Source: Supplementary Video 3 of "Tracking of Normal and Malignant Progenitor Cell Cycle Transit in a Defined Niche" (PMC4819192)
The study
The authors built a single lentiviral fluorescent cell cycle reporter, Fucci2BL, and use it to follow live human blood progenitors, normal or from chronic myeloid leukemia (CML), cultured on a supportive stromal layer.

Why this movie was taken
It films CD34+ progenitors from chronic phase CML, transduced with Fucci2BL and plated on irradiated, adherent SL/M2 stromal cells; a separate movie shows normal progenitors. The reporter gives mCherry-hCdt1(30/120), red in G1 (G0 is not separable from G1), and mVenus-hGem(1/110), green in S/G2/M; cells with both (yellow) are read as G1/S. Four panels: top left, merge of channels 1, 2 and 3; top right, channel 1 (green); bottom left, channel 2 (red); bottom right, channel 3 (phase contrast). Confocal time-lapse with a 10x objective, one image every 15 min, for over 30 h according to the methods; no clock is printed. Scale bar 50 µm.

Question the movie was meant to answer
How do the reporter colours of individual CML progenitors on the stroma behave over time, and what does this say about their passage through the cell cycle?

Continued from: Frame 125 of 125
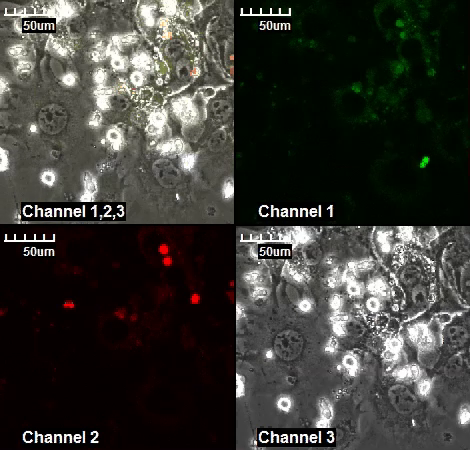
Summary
Fucci2BL makes two opposing degradation systems visible. mCherry-hCdt1 builds up in G1 until SCF-Skp2 destroys it in S phase, while mVenus-hGem builds up from S phase until APC/C destroys it at the end of mitosis. For 31 h the few brightly marked CML cells kept their reporter state. Three cells in the granular cluster held strong mCherry from first frame to last, with weak overlapping mVenus. A fourth, phase-bright and without mVenus, was followed from the first frame; it crawled back and forth while its mCherry slowly rose about 1.5-fold. An mVenus-bright cell arrived within 15 min and was lost at 6.5 h, with no daughters. One seen from 7 h 15 min, probably the same cell, crawled up to 35 µm per interval, left and probably re-entered the field between 15 h 30 min and 18 h, then slowed without visibly dividing. A dimmer mCherry cell faded at about 19 to 20.5 h without gaining mVenus. Irradiated stroma stayed motile, opening gaps (a large one at 11 to 12 h), respreading and probably carrying attached progenitors. Many unmarked round cells moved through, their cycle state unknown.

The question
The movie answers partly. No followed cell visibly exchanged one reporter for the other: the trio stays mCherry-positive in frames 1, 32, 61, 89 and 125, the fourth cell from frame 1 to 125, and the mVenus-bright cell from frame 30 to 125, with identity breaks at the field edge around frames 63 to 71. The reporter can show transit under these conditions. In the companion movie of normal progenitors, also on stroma, one cell gains mVenus, loses mCherry and divides about 15 h after mVenus begins to rise, if the interval is also 15 min. Its two daughters lose mVenus within about 45 minutes and turn mCherry-positive over the next hours; a second cell divides too. The CML cells here therefore fit prolonged G1 or G0, and slow S/G2 or arrest. The movie cannot by itself separate G0 from G1, or slow transit from arrest. The trio's display is nearly saturated, so modest mCherry loss would be hidden; its G1/S reading is doubtful because autofluorescence is likely and viability unproven. A handful of cells in one field of each kind cannot show that CML causes the delay.

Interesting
First, the mVenus-bright cell stays motile while keeping its geminin fragment for nearly 24 h, or about 30 h if the first cell was the same. Its signal rises by about a third until roughly 18 h, then levels off. It could be in G2 arrest, perhaps from BCR-ABL-associated DNA damage, or replicating very slowly. The persistence is moderately certain; the cause is a guess. EdU pulses, γH2AX and phospho-histone H3 staining after tracking would separate these.

Second, the fourth cell's rising mCherry suggests that Cdt1 fragment accumulates without S-phase entry. In mouse immune cells, high Cdt1 signal marks G0 and lower signal cycling G1 (PMC3774768), so this cell may be quiescent yet motile. The rise is fairly certain, quiescence a guess. Ki-67 and p27 staining after tracking would test it.

Third, the non-dividing stroma tears, recoils and respreads, and the trio shifts with it, about 20 µm at 11 to 12 h. Tension may reposition progenitors without their own crawling. I am fairly confident of the remodelling, less so of the carrying. Nuclei move by different amounts, which argues against stage drift. Blebbistatin and labelled stromal membranes would test it.

Fourth, both channels show diffuse signal around dark stromal nuclei (frames 61 and 89), and the trio lies on small granular, phase-dark bodies from the start. Autofluorescent lysosomes, from radiation-induced senescence or engulfed debris, could explain the diffuse signal, and dying or engulfed cells the trio. Imaging stroma alone, spectral unmixing, LAMP1 and senescence staining, and a viability dye would test this.

